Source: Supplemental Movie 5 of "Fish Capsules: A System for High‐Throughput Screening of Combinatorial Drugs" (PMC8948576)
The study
The authors orient awake, unanaesthetised zebrafish larvae in a microfluidic chip, embed each in a small agarose capsule, place the capsules in droplet arrays, and test neuroactive and cardiac drugs, alone and combined, on brain and heart.

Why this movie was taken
It is an example of the brain recordings used to build activity maps. The larva (elavl3:H2B-GCaMP6f, 6-8 days old in the screening experiments) carries a genetically encoded calcium indicator and is held dorsal-up. Fluorescence microscope, 10x objective, camera at 10 Hz. Single panel; printed clock 0 to 148 s; scale bar 50 µm (printed "50 uM"). A red-to-yellow colour scale lies over a grey image; it presumably shows calcium signal, brighter meaning stronger, but no key is given. Whether a drug was present, and the focal plane, are not stated.

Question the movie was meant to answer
In an awake, encapsulated larva, where in the brain does the calcium signal change, and how does it vary over time?

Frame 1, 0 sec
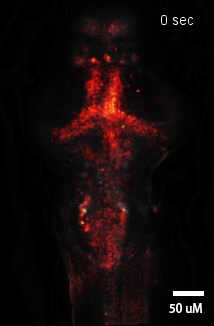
This is the brain of an awake zebrafish larva, seen from above with the forebrain leading and the hindbrain tapering toward the spinal cord. The elavl3 promoter drives H2B-GCaMP6f in most neurons. When a neuron fires, calcium enters through voltage-gated channels and spreads into the nucleus, where the histone-tethered sensor brightens. Nuclear GCaMP rises and decays over seconds, so it reports bursts and sustained activity better than single spikes, and axon-rich neuropil stays dark. Without anaesthetic, sensory, motor and state-related circuits should remain active; the agarose limits movement but not the drive to move. The recording asks which regions change, and whether they change together.

At the outset, signal is strongest in paired bands flanking the midbrain midline and in two arms that continue from them outward and back. Together they frame the dark lateral tectal lobes, so they are probably largely the tectum's periventricular cell layer around its neuropil, although the arms could include the tectal–cerebellar border. Signal peaks where bands and arms meet, more on one side. Small bright spots ahead of the bands may be habenular or posterior forebrain neurons. The forebrain tip and the medulla are dimmer, but clusters along both hindbrain margins stand out, more extensively on one side. One frame cannot separate ongoing firing from resting fluorescence and uneven expression or cell density.

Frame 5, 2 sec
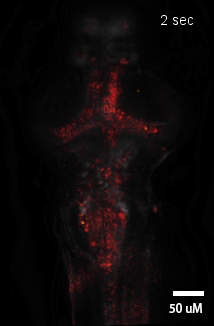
The forebrain and midbrain populations are coming down together from a high-calcium state. The paired midline bands and both arms fade within about two seconds, and most of the forebrain and possible habenular signal drops out. Fixed differences in expression or cell density could not fade this fast, so much of the opening pattern was probably transient calcium, cleared by pumps and exchangers as firing eased. That pace fits nuclear GCaMP6f.

The decline is uneven. One midline band outlasts its partner, and a few cells far out on the same side's arm brighten as their neighbours fade. In the hindbrain, the forward marginal cells dim, the medulla loses only about a third of its signal, and new spots appear just ahead of it. Flank tissue behind the head, which should hold no labelled nuclei, loses a similar fraction to the medulla. Settling light, bleaching or a small shift may therefore account for the medulla's loss, but not for the midbrain's, which is far steeper. What drove the opening state is unknown; the onset of excitation light is one possibility.

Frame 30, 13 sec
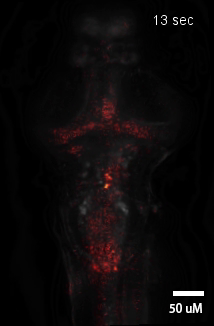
The brain moves from one shared decline to regional activity on different time courses. Neurons in the midbrain band and both arms reach a low near 5 seconds, then the arms partly recover together, while the midline signal contracts to their junction. This recovery argues against bleaching alone and suggests renewed shared input to the two sides.

The anterior hindbrain follows its own schedule. Two columns of neurons beside the midline peak at about 3–5 seconds, as the midbrain falls, then dim; by 13 seconds a compact group remains brightest, mainly in one column. The marginal cells seen earlier go quiet, while medullary signal concentrates toward its caudal end. Diffuse medullary speckle also flickers in step with faint signal in the flank outside the brain, so part of it is probably optical. Small forebrain and possible habenular clusters return at 7–11 seconds and largely fade again.

In other larvae, anterior hindbrain clusters bias turning and keep a calcium trace for 5–10 seconds after a turn (PMC4841782); similar premotor activity is possible here, but no behaviour is recorded to test it.

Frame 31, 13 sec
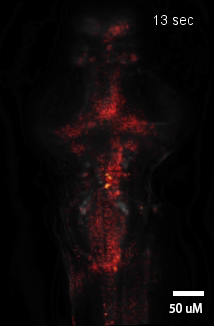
Neurons from forebrain to caudal hindbrain are recruited almost together, within about a second, after several seconds of regional activity. Signal returns in the forebrain and possible habenular clusters, spreads around the midbrain midline, and extends forward from the persistent hindbrain cells as a column toward the cerebellar region. The medulla also fills in, and scattered spots appear farther back.

The recruitment is lopsided: the forebrain patch, midbrain arm, anterior hindbrain column and caudal medulla strengthen mainly on the same side. The opposite arm changes little, the brightest hindbrain cells do not brighten further, and the lateral tectum stays dark, so a uniform light change fits poorly. The signal sits in the clusters where cells usually lie and no tissue border lights up as a line, so large movement is unlikely, although a brief twitch could still add some of the diffuse speckle.

This speed suits a nuclear GCaMP6f onset. A shared arousal signal or an attempted turn, which in other larvae engages one-sided hindbrain activity (PMC4841782), is possible. The frames cannot establish where it began.

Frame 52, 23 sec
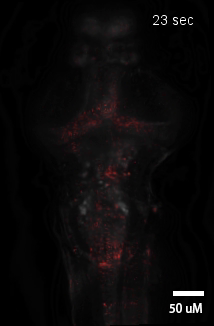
The brain-wide burst is ending, and regions let go of it at different rates. Within about two seconds neurons of both arms, the medulla and most of the anterior hindbrain dim together, fitting sensor decay after a brief shared burst, though a passing twitch could have added to the peak. The forebrain patch lasts until about 16 seconds, then nearly vanishes.

On the same side, anterior hindbrain neurons narrow to an oblique band running forward and outward from near the midline. It stays bright to 16 seconds, fades from its medial part, and is last strong at its outer end at 20 seconds; a small medial group is active again by 23. This outlasts the burst, so these cells probably kept firing, perhaps through recurrent excitation. In other larvae such activity alternates between sides (PMC4841782), but here the opposite column has not taken over.

Weak signal in both arms and a transverse strip in the caudal medulla rise and fall between 19 and 23 seconds. Flank tissue outside the brain flickers at the same moments, so shared light or focus changes could produce much of this, and it is not clear evidence of renewed firing.

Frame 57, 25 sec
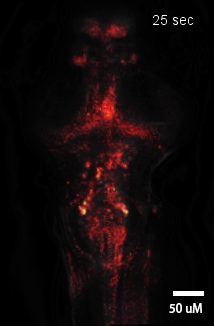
A second brain-wide burst recruits both sides, where the earlier one was lopsided. Between 23 and 24 seconds, in about half a second, neurons light up from the forebrain and possible habenulae through both arms to the caudal medulla. So abrupt an onset fits synchronous firing from a shared trigger, possibly arousal or an attempted struggle. A twitch may add to it, since the skin edge beside the hindbrain and flank tissue outside the brain also brighten. But the signal fills the cell clusters rather than outlining tissue borders, and the lateral tectum stays dark, so most of it is probably calcium.

The signal is already strongest at 24 seconds, then falls, fitting a brief volley followed by calcium clearance. Diffuse midbrain and medullary signal and the caudal strip fade soonest. Paired lateral hindbrain clusters and a group near the midline stay brightest, probably through stronger or longer firing. The lateral clusters were grey and quiet at 23 seconds, so the colour scale seems to report change rather than resting brightness. The previously favoured side still leads in the forebrain and medulla, but its opposite hindbrain column is now clearly engaged.

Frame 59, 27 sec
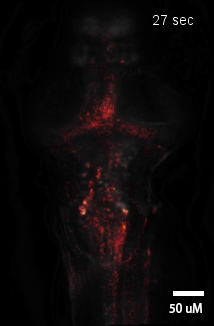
The second burst is winding down, and the anterior hindbrain now favours the side opposite the one that outlasted the first burst. There, a chain of neurons running from near the midline out to the lateral cluster still holds signal at 27 seconds, while much of the formerly favoured column, including most of its lateral cluster, has dropped to grey. Neurons in the chain are dimming too, so they were probably driven longer or harder rather than newly recruited. This resembles the side-to-side switching of turn-biasing circuits in other larvae (PMC4841782), but one reversal does not show a rhythm. The medulla keeps its earlier bias, retaining a strip on the originally favoured side, so the two levels are not locked together.

Neurons in the midbrain midline and both arms fade gradually, as expected for calcium clearance. Forebrain and possible habenular populations hold until 26 seconds, then vanish together by 27; so abrupt a loss is probably sharpened by a display threshold rather than being a sudden stop in every cell.

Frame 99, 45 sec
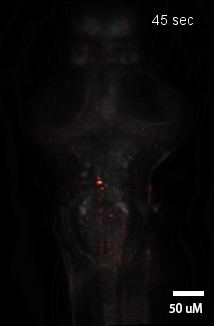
The brain settles into its quietest state so far, but one midline hindbrain group and, for a few seconds, one forebrain lobe keep firing. Neurons in the midbrain band lose most of their signal by 30 seconds and the arms fade more slowly, consistent with calcium clearance and little renewed drive. Diffuse medullary signal persists mainly on its favoured side and thins unevenly to sparse speckle by 45. It declines in step with flank tissue that should hold no labelled nuclei, so much of this slow fade may be bleaching or optical settling rather than neurons falling silent.

Near the midline, at the medial end of the earlier chain, one neuron or a tight group is quiet at 30 seconds, bright by 33 and still bright at 45; a smaller spot joins just behind. This signal rises while the optical background falls, so it implies repeated firing through intrinsic pacemaking or steady input. A matched pair of anterior hindbrain clusters appears at 32–33 seconds and is gone by 39, suggesting brief shared input.

The forebrain lobe opposite the one that led the bursts lights up alone at 39–42 seconds; its partner joins weakly at 44. Local drive can therefore reach one side of the forebrain without a brain-wide event.

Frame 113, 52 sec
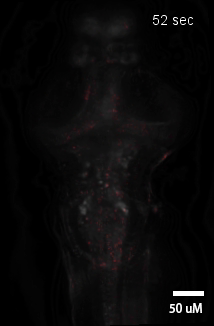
The persistent hindbrain neuron, or tight group, stops firing, and a weaker brain-wide event follows. It stays bright through 47 seconds, falls steeply over about a second from 48 and is grey by 52, so its drive probably ended abruptly, by inhibition or lost input, leaving calcium to clear. A neighbour just across the midline gains modest signal at 48 and peaks at about 50 with the broader event, which the first group does not join. Reciprocal inhibition could link the two, but the neighbour may simply share the input that recruits other regions.

A small cluster at the back of the forebrain, possibly habenular, brightens from 46 to 48 seconds, before the broader recruitment. By about 50, neurons in both arms, the originally favoured forebrain patch and the caudal medulla join. The medulla dims first, while the forebrain and arms linger briefly before nearly vanishing by 52. The early cluster could be a trigger or merely share rising arousal. The skin edge flickers before, during and after this event and is no brighter at its peak, which gives no sign of a twitch and makes that edge an unreliable motion marker.

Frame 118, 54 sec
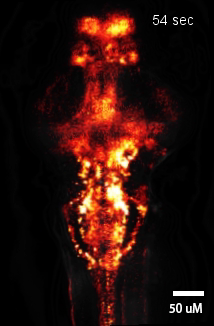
The larva probably makes a struggle or swim attempt, with the widest, strongest brain activation so far. Near-silence gives way within about half a second to signal from forebrain to medulla, including paired spots at the front of the hindbrain. This precedes obvious movement, as expected if central drive caused it, although slow nuclear GCaMP and sampling limit the timing.

At 53 seconds the midline, ventricular margins, tectal outlines and skin edges light up as sharp lines, better explained by tissue displacement than firing. By 54 these mostly disappear, while signal returns to cell clusters that were grey at 52 seconds, so strong calcium remains after the brain settles.

Both forebrain lobes, possible habenulae, hindbrain columns, the caudal medullary rim and rostral spinal cord are now engaged; even lateral tectum glows faintly. The anterior hindbrain is strongest on the side that held the residual medullary signal, compatible with a turn-biased command. Shared arousal, motor drive and movement feedback could all contribute.

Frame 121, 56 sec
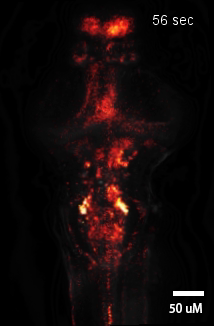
The whole-brain volley is ending, and calcium is draining at rates that differ by cell group. Neurons from forebrain to medulla dim together without shifting position, fitting a brief shared drive followed by clearance. The faint tectal glow, both arms and the caudal medullary rim go first, while the midbrain midline, both forebrain lobes and the central medulla fade more slowly.

The paired lateral hindbrain clusters, also prominent in the second burst, barely dim. Next to one of them, a medial group that began equally bright falls steeply. The lateral neurons are therefore probably still firing or were loaded with more calcium, though display saturation could hide their early decline. This time both sides hold on, unlike the one-sided endings before, so a lasting turn bias is not evident here, even though the rest of the anterior hindbrain remains lopsided.

A thin midline strand persists in the rostral spinal cord as its surroundings fade; it could be spinal neurons or slight residual displacement.

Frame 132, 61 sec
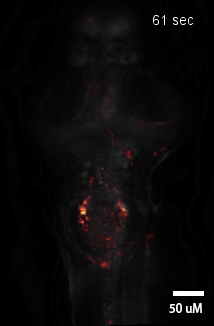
The brain is returning to near-rest, and the lateral hindbrain clusters are the main holdout. Forebrain, midbrain and most anterior hindbrain neurons lose the bulk of their signal by 57–58 seconds and are almost grey by 61. That steady fall with no renewed recruitment fits calcium clearance once the shared drive has stopped.

The lateral clusters decline much more slowly, and a difference between them emerges. The one on the side that led the volley loses half its signal in roughly 2.5 seconds, its partner in about 5, and a short trail of cells behind the partner stays bright. The earlier balance was therefore temporary. The slower cluster was no brighter than the other at 56 seconds, when few cells were still at the display's ceiling, so a larger starting calcium load is an unlikely cause. Longer firing on the trailing side, or slower clearance there, fits better.

A small midline group at the caudal medullary rim brightens by 61 seconds as the surrounding medulla thins to speckles and the flank stays dark, suggesting renewed local activity. The spinal midline strand fades gradually, which suits neuronal calcium but does not exclude slow tissue relaxation.

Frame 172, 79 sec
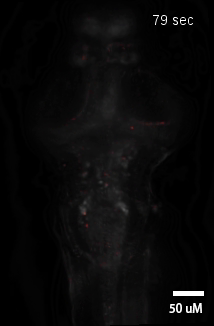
The brain reaches its deepest quiet so far, as the last hindbrain neurons stop firing one by one. The lateral cluster on the side that led the volley is grey by about 64 seconds, while its partner and trailing cells hold signal to about 70. Since the longer-lived cluster began no brighter, that gap favours continued firing or slower clearance over a larger calcium load. The front of the surviving cluster fades before its trailing cells, and by 73 seconds little remains beyond a few spots, two of them still faintly visible at 79. That staggered shutdown suggests cells with different inputs or intrinsic persistence, rather than one shared off-signal.

The caudal medullary midline group dims, briefly strengthens at 67 seconds and is nearly gone by 75, so its renewed local activity did not spread. Low arousal or post-burst recovery could explain the lull. The faint speckle in the flank outside the brain has almost disappeared too, so part of the extra darkness compared with earlier lulls is probably optical rather than neuronal. Faint, thin lines along the tectal borders are probably edge effects.

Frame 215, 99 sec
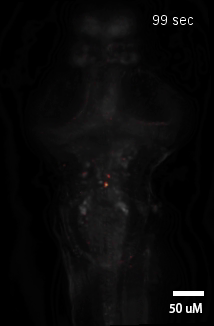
The brain stays quiet overall, but small groups of neurons now fire at separate times without setting off a brain-wide event. The last trailing cell of the lateral hindbrain cluster holds faint signal until about 89 seconds. Both forebrain lobes and a possible habenular spot are active at 85–89, in two waves, and silent by 92, suggesting local bilateral drive. Because wider recruitment does not follow, forebrain activity alone is evidently not a sufficient trigger, which weakens that reading of the 46–48 second cluster.

Near the hindbrain midline, two small spots strengthen by 89 seconds; the rear one stays bright to 99, implying repeated firing. It is probably the neighbour that gained signal at 48, while a cell across from it stays grey. Opposed activity is possible, but a gap of some 40 seconds gives little support for reciprocal inhibition.

A lateral hindbrain cell is bright from about 90 to 97 seconds, long enough to need repeated firing, whereas a midbrain midline group appears only briefly at about 96; both have nearly gone by 99. Such confined signals fit independent local drive rather than shared arousal.

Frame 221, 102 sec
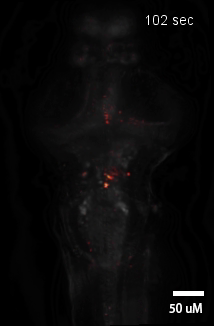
Anterior hindbrain neurons expand from a persistent pair into a one-sided local network, without igniting the whole brain. The rear midline spot stays bright throughout, so its repeated firing continues. The front spot strengthens, and by 101 seconds a farther lateral neuron on the same side lights up with a faint row between them; by 102 that row has filled in around the front spot. The cell across the midline stays grey, and neither skin edge nor flank lights up, so this is unlikely to be a twitch. Build-up over a second or more, rather than half a second, fits local recurrent excitation or slowly rising input to one side, as turn-biasing circuits show in other larvae (PMC4841782).

The midbrain midline group reactivates first, peaking at about 100 seconds and easing while the hindbrain row grows; weak spots follow along the same-side arm. It could help drive the hindbrain, but it also fired at 96 seconds without such recruitment, so shared input is equally plausible. The forebrain and medulla remain near baseline.

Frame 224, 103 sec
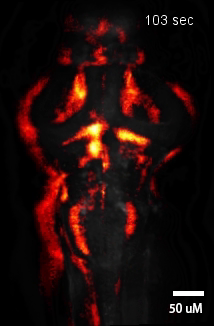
The larva probably launches a second, more forceful struggle or swim attempt, and again brain-wide recruitment comes before obvious movement. Within about half a second, neurons from forebrain to medulla light up as speckled clusters in their usual places. The anterior hindbrain is strongest on the side where the local network had been building, so that network may have biased or helped trigger the event, though rising shared input could explain both.

The body then shifts. Broad bands flare along tectal and hindbrain borders and the skin, first mainly on that same side, then more strongly across the opposite flank. Skin outside the brain should hold no labelled nuclei, so tissue moving into new positions explains this better than firing, and the reversal suggests a side-to-side bend. Real calcium cannot be read here until the brain settles. The grey anatomy underneath stays put even now, so it is a fixed reference picture and cannot show how far the tissue moved.

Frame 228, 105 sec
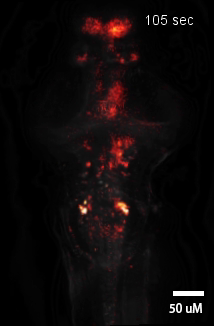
The larva comes back to rest after its probable struggle, and the calcium loaded by that volley can now be read. By 104 seconds the skin and tissue-border bands have gone, while neurons glow in their usual places from both forebrain lobes and possible habenulae to the caudal medullary rim and rostral spinal cord. This supports a real brain-wide activation beneath the movement artefact. The anterior hindbrain is still strongest on the side where the local network had built up, so that bias outlasted the movement, as a turn-biased command might.

Within about a second, both arms, the medullary rim and the spinal signal nearly vanish, while forebrain and midbrain midline fade more slowly. Clearance after a brief drive fits, with a display threshold probably exaggerating the drop in weaker regions. The paired lateral hindbrain clusters again hold best, as after the earlier large bursts. This recurrence suggests a stable cell property or sustained input, perhaps related to motor output or its feedback.

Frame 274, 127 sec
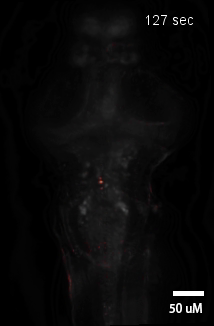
The brain falls back into deep quiet, and then a few hindbrain cells fire on their own, one midline group most persistently. By 109 seconds calcium from the volley has cleared almost everywhere except the lateral hindbrain clusters. These fade to near baseline on both sides at about 112 and are grey by 116. Their lingering signal recurs, but the long one-sided tail of the previous volley does not, so that tail is not a fixed property of one side.

At about 111–116 seconds a small patch at the front of the hindbrain lights up on the side that led the volley, in the place of one of the paired clusters seen at 33 seconds; its partner stays quiet. A lateral cell just behind it glows unevenly for longer, to about 123. Local drive here can therefore be one-sided.

The midline spot appears faintly by 116 and is bright from 120 to 127, with a smaller spot just behind it, implying repeated firing after brain-wide drive has ended. It is probably the neuron or tight group active at about 33–47 seconds. Its neighbour across the midline, active before the second struggle, now stays grey. This third period fits opposed states, perhaps through mutual inhibition, although long silent gaps argue against a simple oscillator. Flickering flank skin is not neuronal.

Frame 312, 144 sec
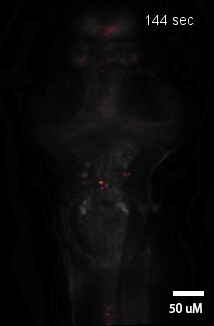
One small midline group of hindbrain neurons carries on firing through an otherwise quiet brain, until weak activity joins it across several regions at 143–144 seconds. Its main spot never returns to rest between about 118 and 144 seconds, although it waxes and wanes, so these neurons kept firing repeatedly for some 25 seconds.

At 143 seconds the group brightens to its strongest in this period, and in the same step its neighbour across the midline and lateral anterior hindbrain spots light up. Over the next second the midline group and its neighbour both ease. Meanwhile neurons between the forebrain lobes become active, with weaker signal in possible habenulae, the midbrain midline, the arms, one lateral cluster and the rostral spinal cord. Mild shared arousal could explain this spread. A thin dotted line along the midline may instead reflect slight displacement, since it resembles a tissue border.

Because the two midline groups rise and fall together here, strict mutual exclusion between them is unlikely, though a shared input could briefly override inhibition.

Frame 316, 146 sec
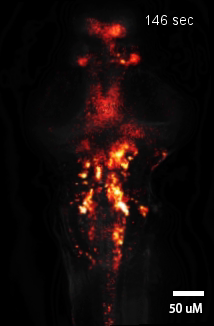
The brain ignites as a whole again, and the two midline hindbrain groups respond differently. Within about half a second neurons from the forebrain lobes and possible habenulae to the medulla and rostral spinal cord light up, most strongly in the anterior hindbrain. Calcium there and in the medulla keeps rising to 146 seconds, so drive probably continues. No sweeping border bands appear; only the unreliable skin edge glows, so a struggle is not evident yet.

The long-active midline group gains nothing from the volley. It was already declining and keeps dimming through 146 seconds, while its neighbour brightens sharply at the onset and is still bright. The same split occurred in the volleys at 24, 54 and 104 seconds, when the neighbour lit up and this group stayed near rest. It is therefore probably left out of the volley input or inhibited during it, rather than trading places with the neighbour through simple mutual inhibition.

Recruitment favours the neighbour's side from the anterior hindbrain into the medulla, apparently the same side as in the second struggle, compatible with a turn-biased command. Both lateral clusters are bright from the first active moment, so they are recruited early as well as slow to fade.

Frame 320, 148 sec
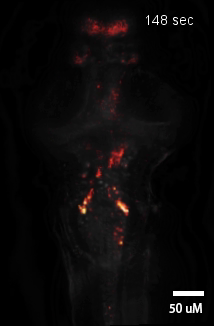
The third large volley is ending, and calcium is clearing without any renewed recruitment. From 146 to 148 seconds neurons dim steadily from forebrain to spinal cord. The arms and most of the medulla reach grey, and the midbrain shrinks to a faint midline streak. The forebrain lobes fade more slowly and become more even between sides, while a small medullary group and an anterior hindbrain patch keep the earlier side bias.

Both lateral hindbrain clusters again hold best. No sweeping border bands appeared in this event, so a large struggle is not needed for their persistence; this weakens movement feedback as the cause and favours sustained drive or a cell property, although a small tail movement could go unseen and saturation could hide early decline.

The two midline hindbrain groups are now both back at rest. The neighbour cleared along with the rest of the volley, so it behaved like one of the volley's members and did not take over sustained firing. The long-active group's activity has ended, and the recording stops before either restarts.

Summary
In this larva, neurons fire in two modes: shared brain-wide volleys, and local activity between them, mainly in the hindbrain. Firing admits calcium, nuclear H2B-GCaMP6f brightens, and clearance dims it over seconds. A high opening state fell within about two seconds, partly with an optical change that also dimmed the flank. Near-synchronous bursts followed at about 13 s (one-sided) and 24 s (two-sided), with a weaker event near 50 s. Large volleys came at about 53, 103 and 145 s. The 53 and 103 s volleys were probably struggles: neurons lit up first, then tissue borders flared. At 103 s most of the signal is displacement, not firing.

After each large volley the arms and medulla usually cleared early, the forebrain more slowly, and paired lateral hindbrain clusters last (56, 105, 148 s). Deep quiet followed at about 79 and 116 s, yet small midline hindbrain groups kept firing, at about 33–47, 89–102 and 116–144 s, and forebrain lobes fired locally at 39–44 and 85–89 s. Shared arousal or motor drive probably triggers the volleys; the frames cannot show which.

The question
The movie answers this partly. Calcium signal changes in the forebrain lobes, possible habenulae, midbrain midline and the arms that continue from it (probably tectal cell layers), anterior hindbrain, medulla and rostral spinal cord; lateral tectum stays mostly dark. Over time, brain-wide events begin within about half a second to a second and decay over seconds, separated by irregular quiet periods with local firing. The clearest frames are 0, 25, 56 and 148 s; 79 and 127 s show quiet and local activity. At 53 and 103 s movement masks calcium. Diffuse speckle, strongest in the medulla, declines over the first 80 s or so together with flank tissue outside the brain, so slow changes there may be optical. The grey anatomy is a fixed picture and cannot show movement or focus. Region names are provisional, the colour scale lacks a key, and one plane in one larva, with unknown drug status, cannot show what is typical.

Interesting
1. Paired lateral hindbrain clusters outlast other regions after the large volleys (56, 105, 148 s), and one side held to about 70 s. This could mean sustained firing or slow calcium handling. I am confident of the persistence, less so of the cause. After the 53 s volley the longer-lived cluster began no brighter than its partner, so a larger starting load is unlikely; saturation hides only the first moments. Voltage imaging or patch recording, with anatomical registration, would test it.

2. Two midline hindbrain groups fire for ten seconds or more in an otherwise quiet brain, on alternate sides across three periods, but they differ in volleys. One joins them; the other stays near rest, or keeps dimming at 145 s. The second may be inhibited during volleys or simply lack their input. I am fairly confident of the difference, but not of its cause; both brightened together at 143 s, so simple mutual exclusion fits poorly. Silencing one group while imaging the other and recording fictive turns would test it.

3. One-sided anterior hindbrain activity built up at 101–102 s, before the 103 s struggle, and the same side led afterward. In other larvae such clusters bias turning (PMC4841782), so it may bias or help trigger movement. Confidence is low, from one event. Many trials with tail tracking, plus optogenetic activation of that side, would test it.

